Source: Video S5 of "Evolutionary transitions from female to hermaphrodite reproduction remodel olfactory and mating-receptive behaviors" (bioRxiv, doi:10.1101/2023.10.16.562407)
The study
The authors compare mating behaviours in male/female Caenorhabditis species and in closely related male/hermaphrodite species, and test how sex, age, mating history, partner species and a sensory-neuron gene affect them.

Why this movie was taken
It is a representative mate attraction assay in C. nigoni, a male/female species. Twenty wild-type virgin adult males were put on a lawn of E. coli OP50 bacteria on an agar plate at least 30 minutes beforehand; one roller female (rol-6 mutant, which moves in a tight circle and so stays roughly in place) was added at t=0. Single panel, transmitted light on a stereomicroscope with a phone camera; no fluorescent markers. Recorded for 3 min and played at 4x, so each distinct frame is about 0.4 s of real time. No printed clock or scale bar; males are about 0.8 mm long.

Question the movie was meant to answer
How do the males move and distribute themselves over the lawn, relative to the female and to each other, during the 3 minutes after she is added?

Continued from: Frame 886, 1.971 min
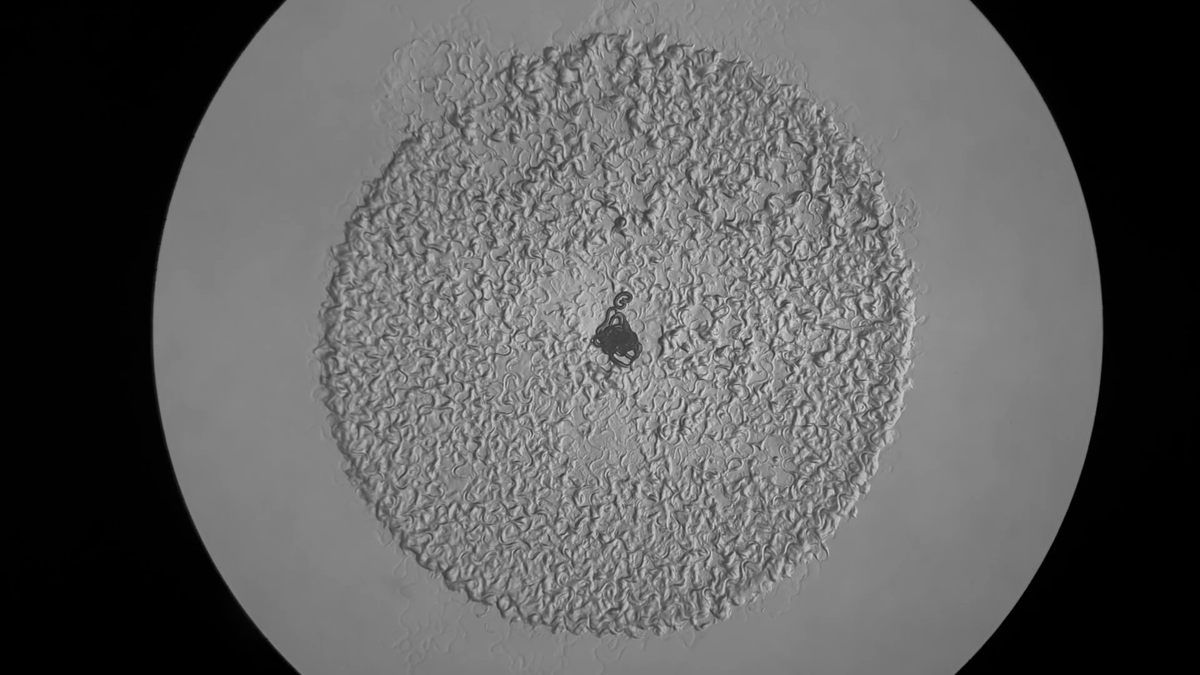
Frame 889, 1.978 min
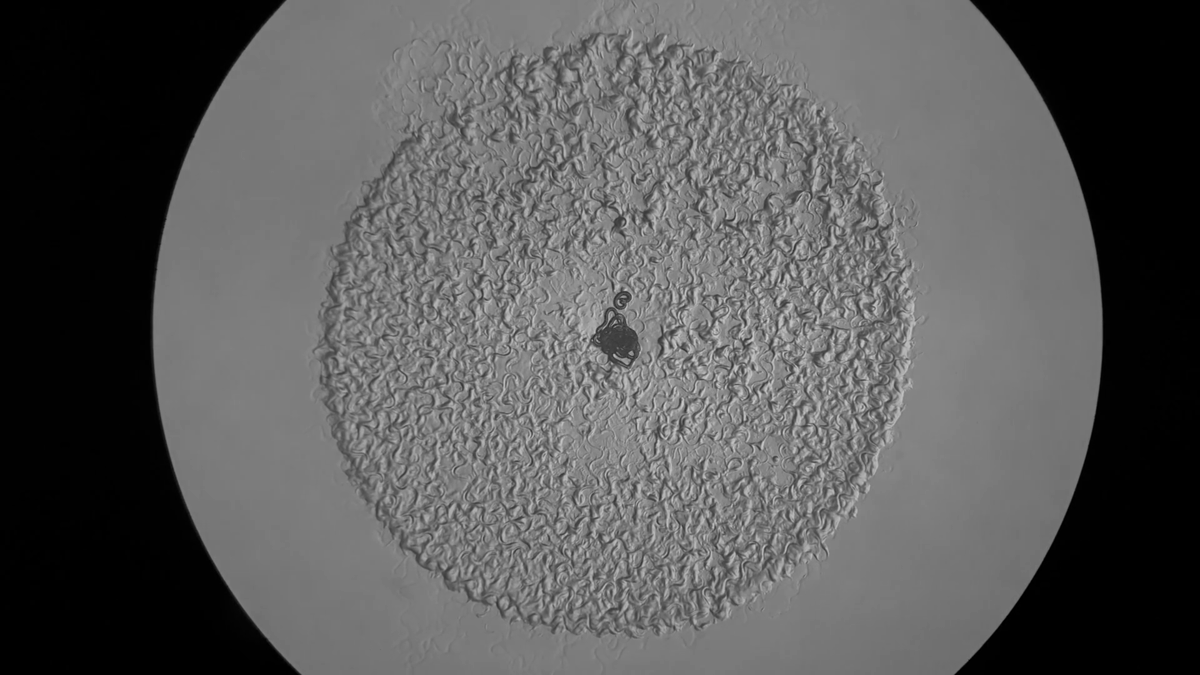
Over this 0.4 s, the males hold their distribution: one remains just outside the group, and the rest stay packed where the female was, so nothing here bears on attraction itself. The outside male keeps his place while his coil closes slightly further, with the inner end tucked against his own body. That mildly favours self-contact over a resampling turn, but it is too brief to decide, and his tail still cannot be identified.

The tall arch that reached or nearly reached him broadens and shifts sideways, leaving a narrow gap, while the neighbouring arch leans toward the opposite flank. Neither body follows or grips him, which supports the earlier view that these males were sliding along one another rather than seeking him. Elsewhere a flank bulge flattens into the mass, while the open loop on the side away from him persists. The males thus reposition within fractions of a second without leaving, probably through continued scanning and jostling.

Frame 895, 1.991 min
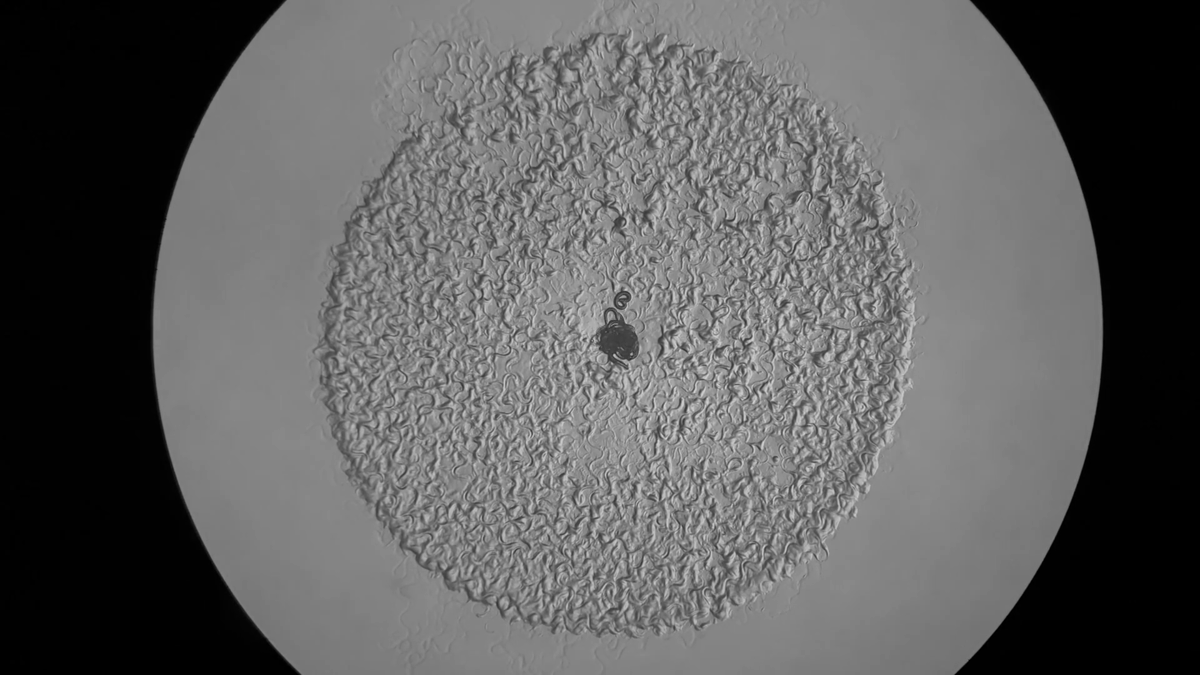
The males around the female contract into a denser mass within about 0.8 s, while the group stays anchored and no male joins or leaves. The shorter arch on the side of the outside male sinks almost flat against the mass and the opposite flank smooths. The tall arch stays out as an open loop. On the far side, the wide loop that had persisted opens: one side draws into the group, leaving closely parallel strands projecting outward. Such quick, uncoordinated changes fit individual males sliding and bending against one another, probably as they scan for contact, rather than the group moving together.

The outside male neither advances nor uncoils. His coil becomes indented on one side as its inner part shifts, so he is actively bending rather than immobile. This still fits self-contact, but does not establish it. Copulation remains hidden.

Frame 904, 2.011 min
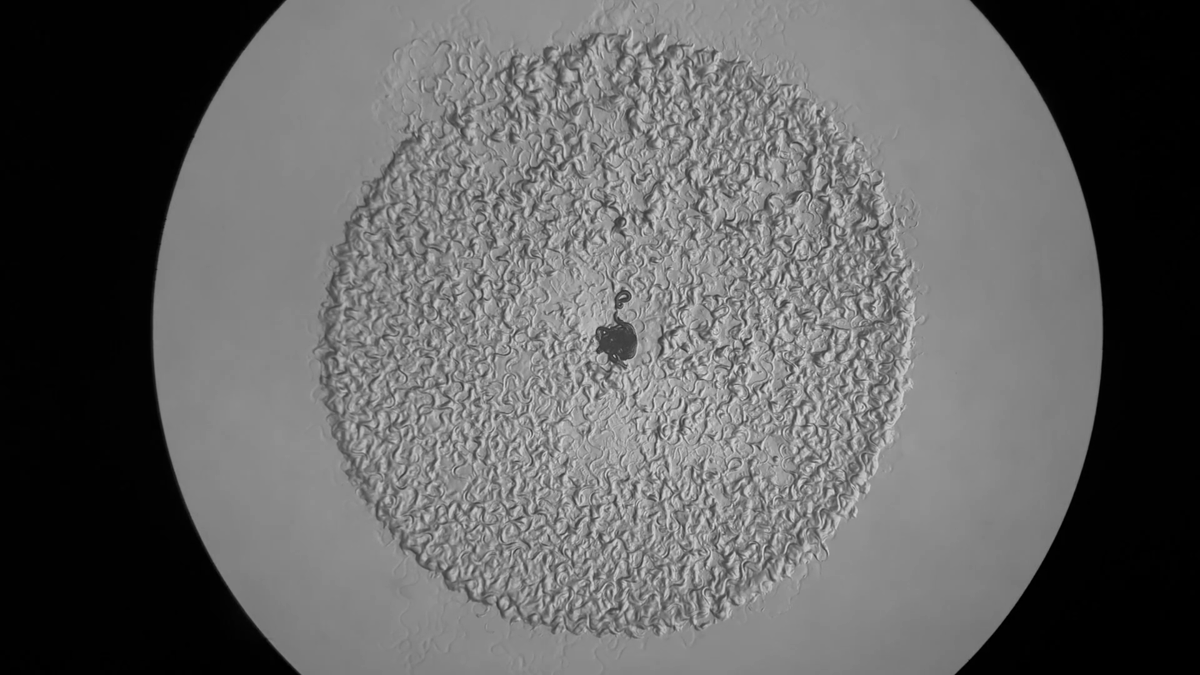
A male at the cluster's edge frees one end of his body and brings it almost to the outside male, narrowing the last gap from the group's side. The tall arch was his bent body: within about 0.3 s one limb has come out of the mass as a hook, which then straightens and swings until its tip meets or nearly meets the outside male's coil. This weakens my earlier view that these bodies only slide past him. A head probing outward or a tail searching for contact could both do this, as could ordinary bending, and the end cannot be identified.

The outside male still does not advance, but his coil loosens into an open loop with a small curl at the end nearest the cluster. Continuous self-pressing therefore looks less likely.

On the opposite flank, other males push out a new loop while the projecting strands beneath shorten slightly. The group stays anchored and nobody leaves, so males keep exchanging contacts at its surface; copulation remains hidden.

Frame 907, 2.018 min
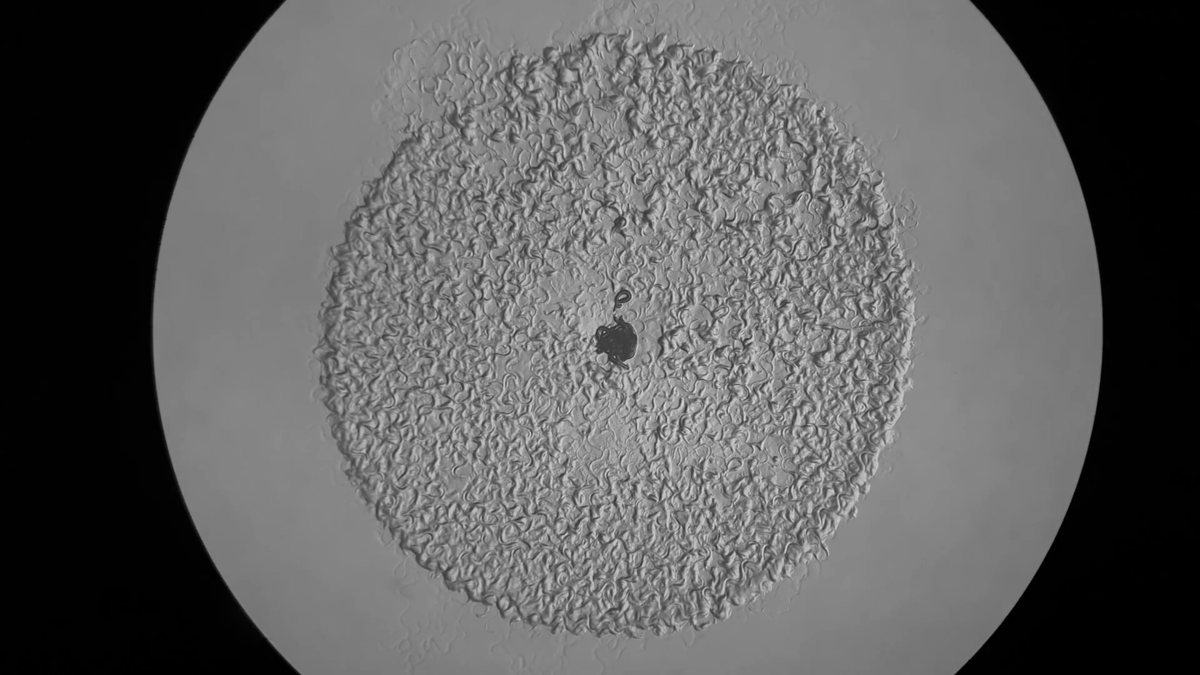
The group and the outside male nearly lose the contact they had just approached, because the probing male in the group draws back. In about 0.4 s his projecting end shortens and bends over into a low hook, with a second short peak beside it, so any touch did not lead to gripping or following. This favours brief probing or ordinary bending over a sustained contact response, and weakens the idea that he was recruiting or seeking the outside male.

The outside male keeps his open loop in place, but the small curl at his near end unrolls and a thin tip now points toward the group. He may be starting to reach forward, though a lawn groove beneath could exaggerate the tip and head and tail remain indistinguishable.

On the opposite flank the newly pushed-out loop tightens, while the strands below lengthen slightly. The group stays anchored with nobody leaving, and copulation remains hidden.

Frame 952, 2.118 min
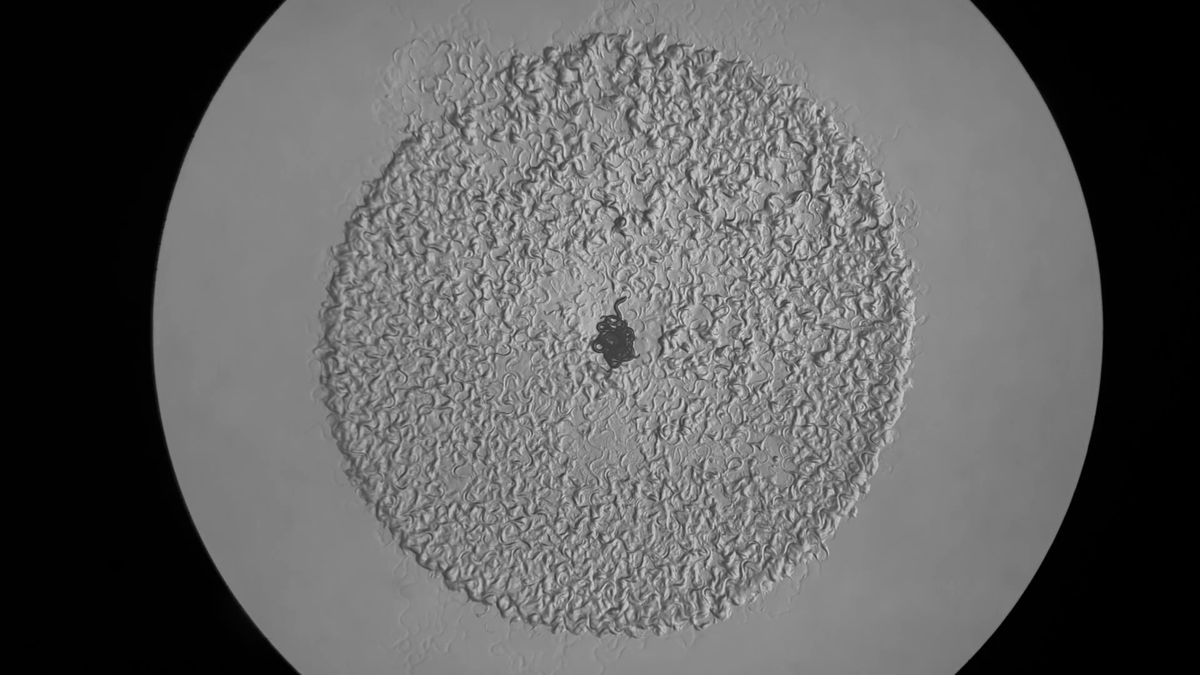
The last outside male now joins the group around the female, so every visible male is in contact with her or with other males. The thin tip seen earlier was the start of a reach: within about 1-2 s his near end extends to the group's edge, and over the next 1-2 s his loop unwinds as the rest of his body follows along the same curve. He then advances more slowly, and only his trailing part still projects. This is probably directed forward crawling, although backing cannot be excluded because head and tail remain indistinguishable. His long coil was therefore a pause in approach rather than lost attraction, and its cause remains unknown.

Meanwhile the dense mass loosens into many small loops, including several where he enters. Some may be his own front end; others are probably males bending and scanning around neighbours. Nobody leaves and the group stays anchored, so the cues or contacts holding it persist, while copulation remains hidden.

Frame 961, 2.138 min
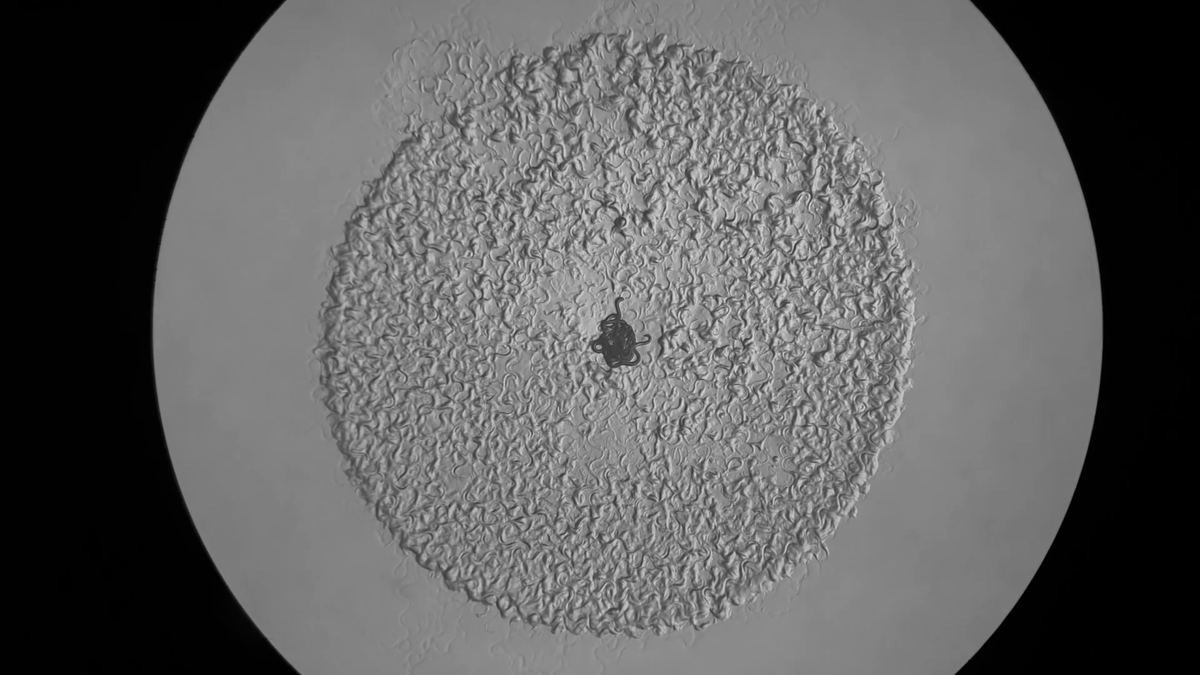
The last arrival keeps working his way into the group around the female while males already inside shift posture. Over about 1.2 s his exposed part shortens only a little, and its outer end slides along the curve the body already held, now looking thinner. Sliding along his own path supports propulsion by body waves, probably forward crawling with the tail trailing, but the ends still cannot be told apart.

On the adjoining flank, a small tip grows within about 0.7 s into a projecting body end, then hooks back on itself. Below it another tip bends into a closed loop. The first may be a head probing or a tail that has lost contact and is searching, and crowding could push either outward. Meanwhile the small loops where the newcomer entered flatten into tighter strands, while one loop on the opposite flank persists. Nobody detaches, so these are local rearrangements within a held aggregate; copulation remains hidden.

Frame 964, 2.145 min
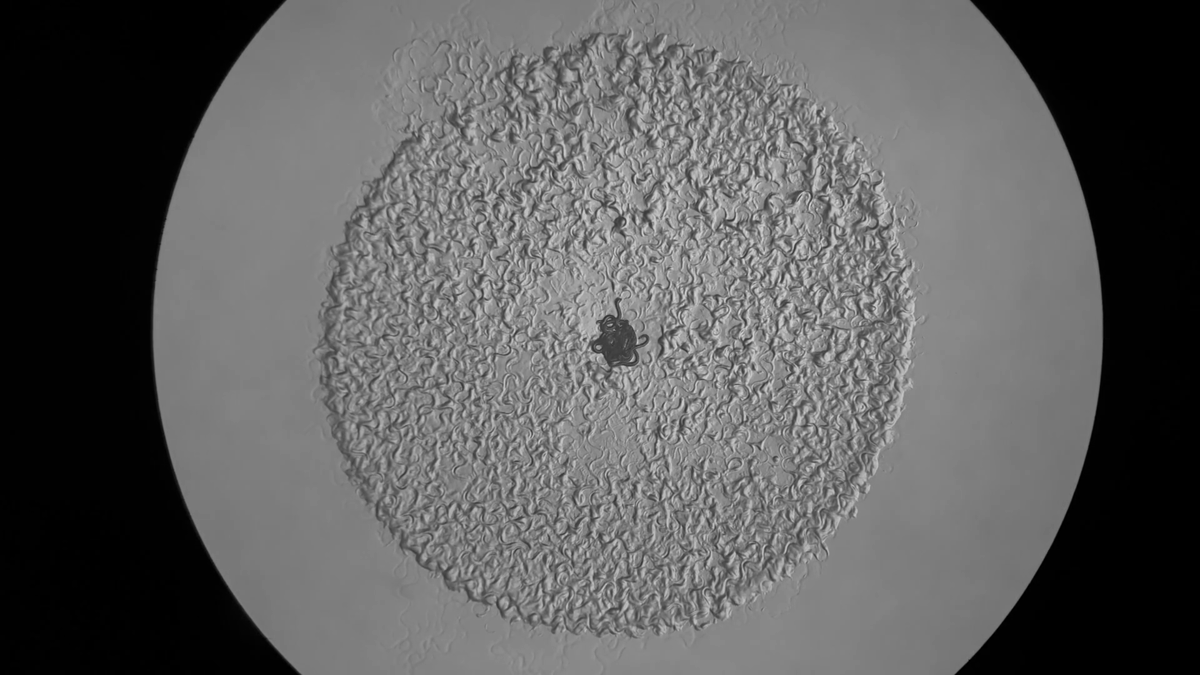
The males hold their aggregate around the female over this 0.4 s. Nobody joins or leaves, and the rest of the lawn stays empty of visible males, so attraction itself shows no change.

The last arrival draws in a little more. His exposed part shortens slightly and the bend at its outer end straightens as it slides onto the path his body already held, which again fits propulsion by body waves, though head and tail remain indistinguishable. Where he enters, flattened strands reopen into small loops and a short tip appears beside them, probably his own body or neighbours shifting to make room.

On the adjoining flank, the projecting body end curls further until its tip points back toward the group. This mildly favours an end regaining contact, perhaps a searching tail, over a male trying to leave, but ordinary bending could do the same. The closed loop below it is pulled closer to the mass, while the loop on the opposite flank persists. Copulation remains hidden.

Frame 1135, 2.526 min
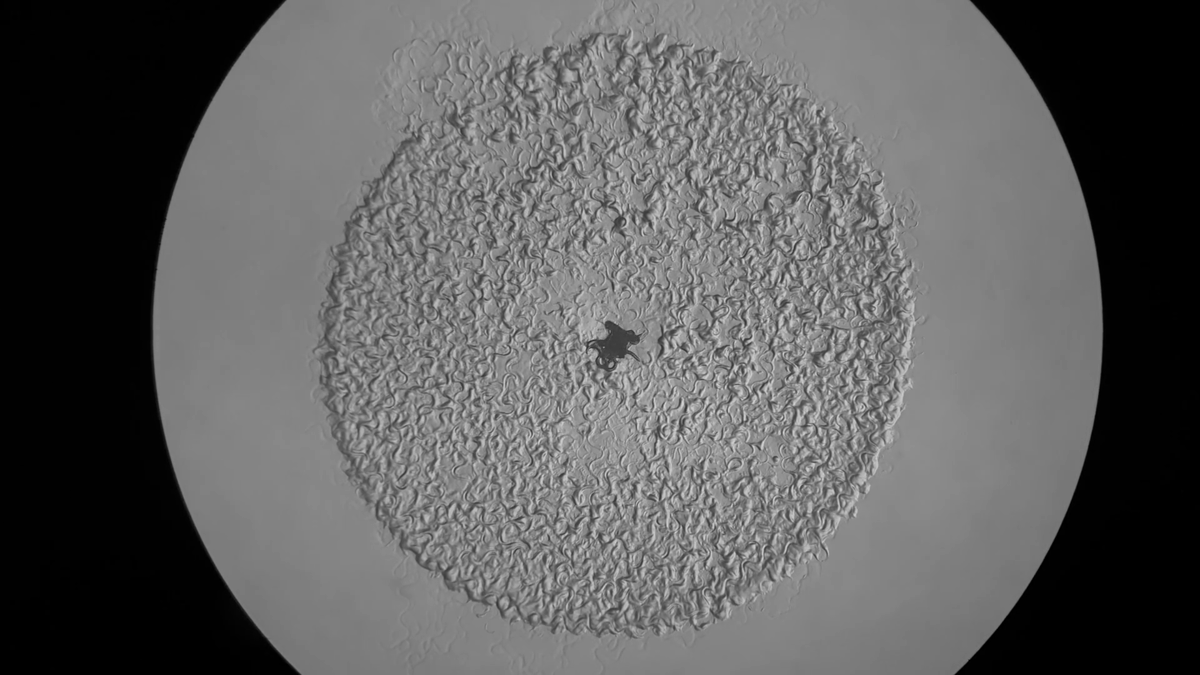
The female, or the group around her, now holds every visible male: the last arrival is absorbed, and nobody leaves in about 23 s. His exposed end slides straight into the group and is gone within about 3 s, as expected if he keeps crawling along his own path. Beside him another body end emerges after about 1 s, hooks, closes into a loop by about 4 s and is drawn in by about 8 s; it could be a neighbour's or his own leading end. The end that was curling out from the adjoining flank also returns with no departure, which supports regaining contact over escape.

The group packs progressively into a compact mass for about 12–14 s, its outline shrinking by nearly a third, then over the last 8 s pushes out blunt lobes and tapered bundles of near-parallel bodies on several sides. The centre looks more solid, so males are probably piling over one another as they compete for access to her. Parallel bundles fit males scanning along neighbours, but the water film on agar can also pull touching worms together, so adhesion may help hold the group alongside female cues and tail contact.

The group barely drifts, and copulation remains hidden.

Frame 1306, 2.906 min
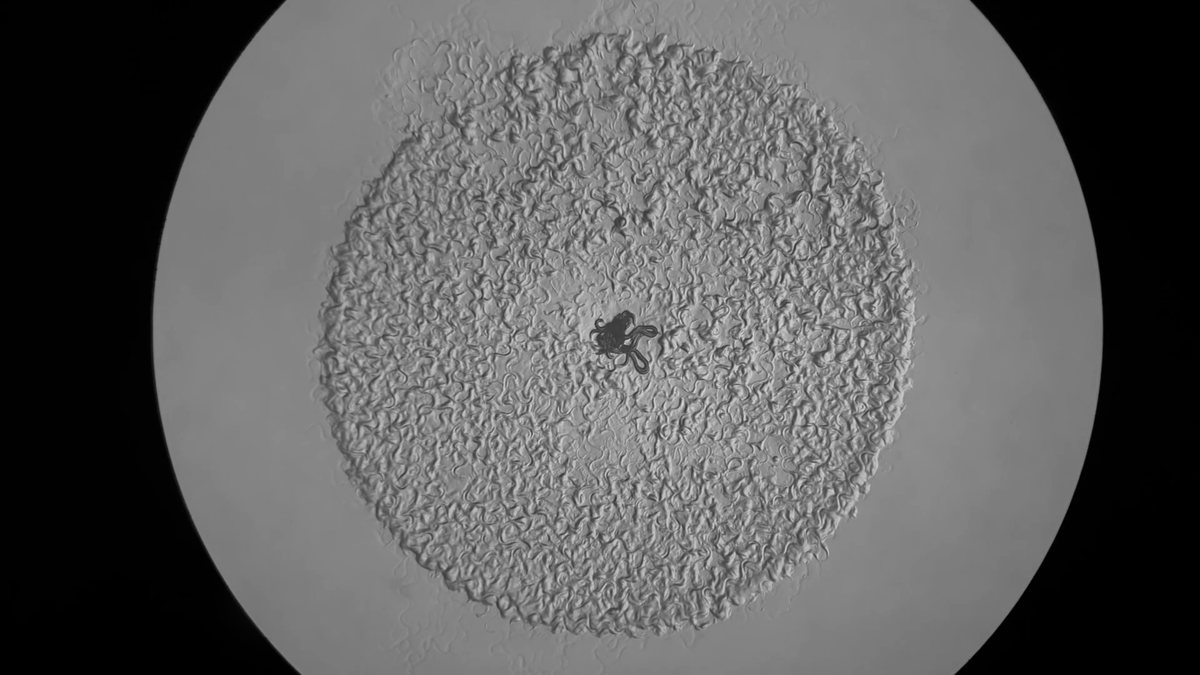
The female's group keeps every visible male for another 23 s, so convergence has become lasting retention: nobody leaves, no male is seen elsewhere on the lawn, and the group stays anchored. The earlier lobes and bundles are drawn in by about 8 s, then the males open into loops on several sides over the next 8 s. The packing is therefore reversible, which tempers my earlier suggestion that they were progressively piling up.

In the last 8 s, several bodies trail out on one flank and then form two long hairpins of closely parallel strands, while the rest stay dense. Hairpins would arise if males bend outward while both ends stay engaged in the group, probably with tails scanning or pressed on a neighbour. A water film could hold the strands together, but such rapid reshaping needs active bending. Males may be prolonging the cluster by stimulating one another; the female could also be within a hairpin, and copulation remains hidden.

